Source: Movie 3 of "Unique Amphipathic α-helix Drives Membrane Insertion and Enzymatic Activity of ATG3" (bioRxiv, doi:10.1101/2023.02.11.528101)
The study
ATG3 is the E2-like enzyme that transfers LC3 to the lipid PE during autophagosome formation. The authors study its N-terminal amphipathic helix, by putting altered versions of human ATG3 into mouse embryonic fibroblasts (MEFs) that lack their own ATG3, and by simulations.

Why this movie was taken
It is one of a set of live films comparing normal and altered ATG3. Here the ATG3 lacks the helix (ΔAH, residues 1-18 removed) and carries GFP inserted in its middle (inGFP). Halo-tagged ATG5, labelled with the far-red dye SaraFluor 650T, marks autophagic membranes. Cells are in starvation medium, 37 °C, on a DeltaVision widefield microscope (60x), deconvolved. Three stacked panels without labels: top red, presumably Halo-ATG5; middle green, presumably ATG3ΔAH-inGFP; bottom, merge. Images were taken every 30 s; 41 frames, so about 20 min if every time point is shown. No clock or scale bar is visible. Identification rests on caption and file order.

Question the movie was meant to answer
How are ATG3ΔAH and ATG5 each distributed over time in starved cells, and do their signals relate to each other?

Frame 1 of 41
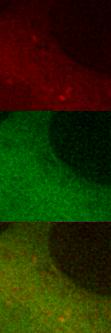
This fibroblast is starved, a condition that drives it to build autophagosomes, and a few sites of assembly already seem to be present. Halo-ATG5 gathers into several faint puncta in the cytoplasm near a large, smooth-edged region that excludes both proteins, almost certainly the nucleus. The ATG5 puncta stand only modestly above a diffuse cytosolic pool.

From other work, ATG5 joined to ATG12 and bound to ATG16L1 sits on the growing phagophore, the cup-shaped precursor, and leaves around closure. There the complex acts like an E3: it stimulates ATG3, which carries LC3 on its catalytic cysteine, to pass LC3 to the lipid PE. ATG3's N-terminal amphipathic helix is thought to insert into loosely packed or highly curved membrane, bringing the enzyme to its lipid substrate. Here that helix is missing, so the experiment asks whether ATG3 can still collect where ATG5 marks the membrane.

At this moment ATG3ΔAH-inGFP fills the cytoplasm almost evenly, and I see no clear enrichment at the brightest ATG5 puncta, which keep an ATG5-dominated signal in the merge. Weak or brief binding could be hidden beneath the bright soluble pool, and one frame cannot show whether these puncta are growing phagophores.

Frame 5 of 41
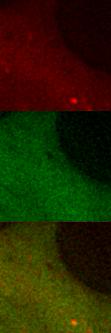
One assembly site is gathering ATG5 over these roughly two minutes. The brightest punctum below the nucleus strengthens stepwise through the first 90 s or so, then stays bright and compact, while the surrounding cytosolic ATG5 does not rise with it. That fits net recruitment of the ATG12–ATG5–ATG16L1 complex from the soluble pool onto an early phagophore, although movement into focus could contribute. Its sideways drift partly follows the nucleus, so it is not clear evidence of transport. The faint ATG5 punctum higher up beside the nucleus fades, perhaps by dissociation or by leaving focus.

ATG3ΔAH-inGFP remains overwhelmingly diffuse. At the strengthening site it shows nothing through the first minute, then a faint excess, about 15% and then 28% above the surrounding cytosol in the last two frames; only the last value stands clear of the noise. So ATG5 becomes strongly concentrated here while helix-less ATG3 gathers weakly at most. Weak gathering could come from contact with the ATG12–ATG5 complex, which binds ATG3 directly (PMC10851258), or it may be chance brightness close to the edge of the field. The film does not measure LC3 lipidation.

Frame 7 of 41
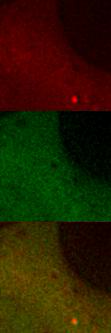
The ATG5-marked site has passed from gathering protein to holding it: over this minute the main punctum stays bright and compact, with no clear further gain. A steady level could mean that ATG5 complexes now bind and leave at similar rates, as expected of a persisting phagophore. Its slight elongation in the latest frame is close to the resolution limit, so I would not read it as membrane growth. A weaker ATG5 spot close beside it also holds, while another at the very edge of the field eases slightly and may simply be leaving view.

ATG3ΔAH forms no sharp, lasting punctum to match. Its signal at the main site wavers between about 10% and 30% above the surrounding cytosol while ATG5 stays high, so any binding is weak beside the strong ATG5 concentration. Otherwise the helix-less enzyme behaves like a soluble protein, filling the cytosol around a small ATG3-poor void near the nucleus that persists and shifts slightly. That void is probably an organelle such as an endosome, lysosome or lipid droplet; no marker here identifies it. The diffuse ATG3ΔAH signal also dims across the whole cytosol, so bleaching or depth is likelier than local redistribution.

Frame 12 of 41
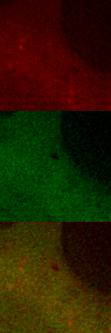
The main site now loses its ATG5, ending the holding phase. The punctum stays bright for the first 30 s, dims abruptly over the next 30 s, and is barely distinguishable from cytosol by the end. It fades while still within the field, so either the ATG5 complex dissociated or the structure left focus. The ATG3-poor void also fades and then returns while ATG5 does not, so focus or organelle movement is a real concern, though the void's return makes a lasting focus shift less likely.

In other work, ATG5 leaves around phagophore closure, and cells lacking ATG3 tend to accumulate ATG5 structures. Loss here therefore cannot be read as a completed autophagosome; the site may instead have come apart.

Farther from the nucleus, weak ATG5 spots flicker, and a small pair is clearer in the last two frames, possibly early assembly. ATG3ΔAH remains diffuse, with no matching spot during the fading or at the new pair.

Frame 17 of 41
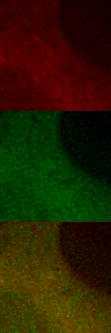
The second candidate site, the small pair seen earlier, does gain ATG5, but only briefly. One compact punctum is clear after 30 s. In the next frame the bright spot lies markedly closer to the nucleus, though the nuclear edge has not moved. Either the structure moved quickly or one site faded as another appeared; 30 s sampling cannot separate these. That spot dims, is only a faint smear by the fourth frame, and is lost in the last, when no strong ATG5 site remains.

Such short episodes could be early assemblies that recruit ATG5 but do not persist, though focus is a concern: the ATG3-poor void disappears while the punctum is bright and returns as it fades. The void is weak again in the last frame without the punctum returning, so one simple focus shift does not explain everything.

ATG3ΔAH remains diffuse, with no convincing spot even at peak ATG5. In this episode ATG5 therefore reaches its maximum without visible ATG3ΔAH enrichment, and any slight excess as ATG5 fades is within the noise.

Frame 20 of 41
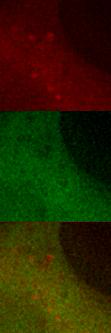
The cell begins a new round of ATG5 assembly, now at several sites rather than one. From almost none, a punctum beside the nucleus appears within 30 s and persists to the current frame. A second, closer to the nucleus, is faint after 60 s and clear by 90 s, while weaker spots farther along the cytoplasm come and go before two or three stand out. Starvation probably keeps initiating phagophores, with ATG5 drawn repeatedly from its soluble pool. However, ATG3-poor voids sharpen over the same interval, so improved focus may add to the apparent burst.

ATG3ΔAH still forms no matching puncta. The ATG5 spot nearest the nucleus lies on or beside an ATG3-poor void, so ATG5 may be on or next to an organelle that displaces cytosolic ATG3. Its strong ATG5 dominance in the merge may thus partly reflect local loss of ATG3 signal. The other sites, in more even ATG3 signal, are better evidence that ATG5 gathers without visible ATG3ΔAH enrichment.

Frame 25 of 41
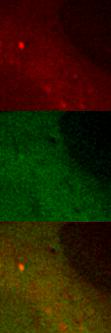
One site now concentrates ATG5 as strongly as the first one did at its peak. A compact punctum, farther from the nucleus than the previous pair, is already bright 30 s into the interval, while the outer member of that pair is still faintly visible beside it, so it is probably a separate structure. It strengthens over the next frames and stays nearly in place for the remaining two minutes. Its abrupt start, unlike the stepwise gain at the first site, could mean rapid recruitment of ATG5 complexes or a structure arriving from another plane. Its flicker and slight elongation do not establish growth. ATG5 has left the ATG3-poor void beside the nucleus, which persists, so that association was brief. Farther along the cytoplasm two weaker ATG5 sites also hold through the last minute.

ATG3ΔAH now shows a speck coinciding with the bright punctum, about 28%, 37% and 50% above the surrounding cytosol in the last three frames. That is well beyond the cytosolic noise, so the helix-less enzyme probably does collect weakly where ATG5 is dense, perhaps through protein contacts such as LC3 or the ATG12–ATG5 complex. It remains far less concentrated than ATG5. A small autofluorescent granule at the same place cannot be excluded, and neither weaker site shows a clear excess.

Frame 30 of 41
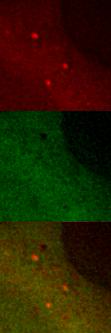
The cell now sustains several ATG5 sites at once, so assembly is no longer dominated by a single structure. Two weak spots between the strong punctum and the lower nuclear edge gain ATG5: one peaks after about 90 s and then eases, while the other, nearer the nucleus, emerges by 60 s and becomes compact. Both persist to the current frame, consistent with net ATG5 recruitment to phagophores.

The strong site itself dims to a faint spot by 90 s, then brightens again within a minute, closer to the ATG3-poor void. The faint spot keeps a nearly continuous path from one bright phase to the next, so one structure that moved in depth and returned is likelier than a replacement. The void stays sharp during the dimming, arguing against a whole-field focus shift.

ATG3ΔAH forms no sharp spot at any of the three sites. The speck at the strong site weakens but does not vanish: about 25% above the surrounding cytosol for the next minute, then 13–18%, close to the noise of single frames. The peaking site shows a similar brief excess. Weak ATG3ΔAH enrichment thus accompanies strong ATG5 more than once, so losing the helix need not abolish contact with these sites. Normal ATG3 is needed for comparison.

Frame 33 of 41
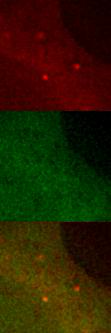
The ATG5 sites now diverge: one loses ATG5 while two keep it. The site near the ATG3-poor void dims stepwise to a broad, faint spot by 90 s. It starts dimming while the void is still distinct, and the other two puncta remain compact, so a whole-field focus shift is unlikely. ATG5 complexes are probably leaving, although in the last frame the void also fades, so local movement in depth may contribute. The void and this site shift in opposite directions, which argues against a stable tether.

The two persisting sites also move independently. The one nearer the nucleus ends closer to the nuclear edge after some back-and-forth, and their separation widens, consistent with separate structures jostled in the cytoplasm.

ATG3ΔAH remains mostly diffuse, but a speck builds at the lower ATG5 punctum: nothing at 30 s, about 20% above the surrounding cytosol at 60 s and nearly 40% in the last frame, clearly beyond the noise. This repeats at a second site the weak enrichment seen at the earlier strong punctum, which makes chance brightness less likely. ATG5 at this punctum changes less than the speck does, so simple leakage of the ATG5 signal would not explain it.

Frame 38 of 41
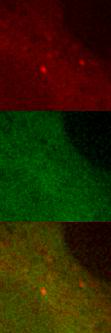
The cell keeps holding ATG5 at the site farther from the nucleus, which can be followed back about seven and a half minutes to one of the weak spots of the multi-site phase; it brightens slightly around 90 s before easing. This fits a long-lived phagophore exchanging ATG5 complexes with the cytosol. Its slight elongation is too close to the resolution limit to show membrane growth, and its drift toward the nucleus need not be directed transport.

The neighbouring site nearly vanishes at 60 s, then regains most of its ATG5 over the next minute and follows the receding nuclear edge. As the farther punctum stays bright throughout, local movement in depth is likelier than ATG5 release followed by rapid reassembly. The site near the ATG3-poor void loses most of its remaining ATG5 and does not recover even when the void is sharp again, which supports dissociation.

ATG3ΔAH stays visible as a speck at the farther site for the first minute, 34–42% above the surrounding cytosol, then drops sharply when ATG5 is brightest and remains near 12%. Weak binding that does not track the ATG5 amount is therefore plausible, as is a coincident autofluorescent granule; a lasting, ATG5-like concentration of ATG3ΔAH does not form.

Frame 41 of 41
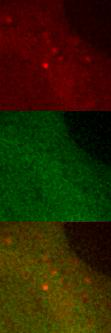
The cell ends the film still holding ATG5 at its long-lived site, followed now for about nine minutes and bright for the last six and a half, while weaker sites appear around it. That punctum stays bright and compact throughout, so ATG5 complexes probably remain engaged on a phagophore that has not reached the release step. The site nearer the nucleus stays visible but becomes weak and diffuse.

Between them, a faint ATG5 spot strengthens, fades at 60 s, and a close pair stands out in the last frame; another spot near the field edge, away from the nucleus, likewise comes and goes. These may be new assemblies, but the ATG3-poor void blurs over the same interval, so a change in depth could have revealed them.

ATG3ΔAH stays diffuse, with only a faint excess at the persistent site: about 10% above the surrounding cytosol at first and 24% in the last frame. Across the film ATG5 repeatedly gathers into strong puncta, while helix-less ATG3 stays essentially cytosolic with weak, fluctuating enrichment at the brightest sites. Without the helix ATG3 can thus be present there at low levels; the film cannot show whether the helix would hold more. Whether these sites lipidate LC3 or close is not shown.

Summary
Starvation drives cells to build phagophores. In other work, ATG12–ATG5–ATG16L1 sits on these membranes and stimulates ATG3 to transfer LC3 to PE (PMC10851258). Here ATG5 gathers repeatedly from a diffuse pool into short- and longer-lived puncta. One site gains ATG5 over the first 1.5 min, holds it to about 3.5 min, and fades by 5.5 min. A second episode runs only from about 6 to 7.5 min. Several sites then appear by 9.5 min, and a bright one is followed from 10 to about 16 min, with a dip near 13.5 min. By 14.5 min the cell holds several at once. One of these can be followed from about 11 min to the end at 20 min and is bright for the last 6.5 min, while its neighbours weaken and new spots appear. Focus changes may explain some appearances and losses. Throughout, ATG3ΔAH fills the cytosol and is low in the nucleus, with only a weak, fluctuating excess at the brightest ATG5 sites. Neither LC3 lipidation nor phagophore closure is visible.

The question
Partly answered. ATG5 forms changing puncta over a cytosolic pool, whereas ATG3ΔAH is essentially diffuse; both are low in the nucleus. Their local patterns are not wholly unrelated. At bright ATG5 puncta ATG3ΔAH averages about 20% above the surrounding cytosol, against none at random cytosolic positions or at the same places ten minutes apart. Specks are clearest in frames 23–25 and 33–35, at two separate sites; frame 14 shows an ATG5 peak without one. The excess is small beside that of ATG5, which averages more than twice the surrounding level. Normal ATG3 is also faint: measured the same way, it averages about 14% at bright puncta in one companion film and almost nothing in the other. Display scaling differs between films, so these figures cannot be ranked. The authors, counting more than 100 puncta, report no correlation for ΔAH. This one field neither proves nor refutes a need for the helix.

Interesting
1. ATG5 sites differ in lifetime: some fade within about two minutes, while one lasts about nine. Short ones may be abortive assemblies. The long one need not be a phagophore stalled by poor lipidation, because ATG5 puncta followed for eight minutes or more also occur in both normal-ATG3 films. Confidence is moderate for the difference, low for the cause. Track sites in 3D with LC3 and a closure assay, comparing normal ATG3, ΔAH and no ATG3.

2. ATG3ΔAH is excluded from small voids near the nucleus, and ATG5 briefly lies on or beside one around 9.5 min. Phagophores might assemble next to an organelle, but the later independent movement argues against a stable tether. Confidence is high for a void, low for contact. Add lysosome, endosome, lipid-droplet and ER markers, then use correlative electron microscopy.

3. Weak ATG3ΔAH enrichment recurs at bright ATG5 sites, possibly through contacts with LC3 or ATG12–ATG5. It does not simply scale with ATG5 at each site, and normal-ATG3 film 1 shows almost none at equally bright ATG5, so signal leakage is unlikely; autofluorescence remains possible. Confidence is fairly high for the excess, low for its cause. Image cells without GFP, then use TIRF or single molecules at low expression with mutants that disrupt those contacts.

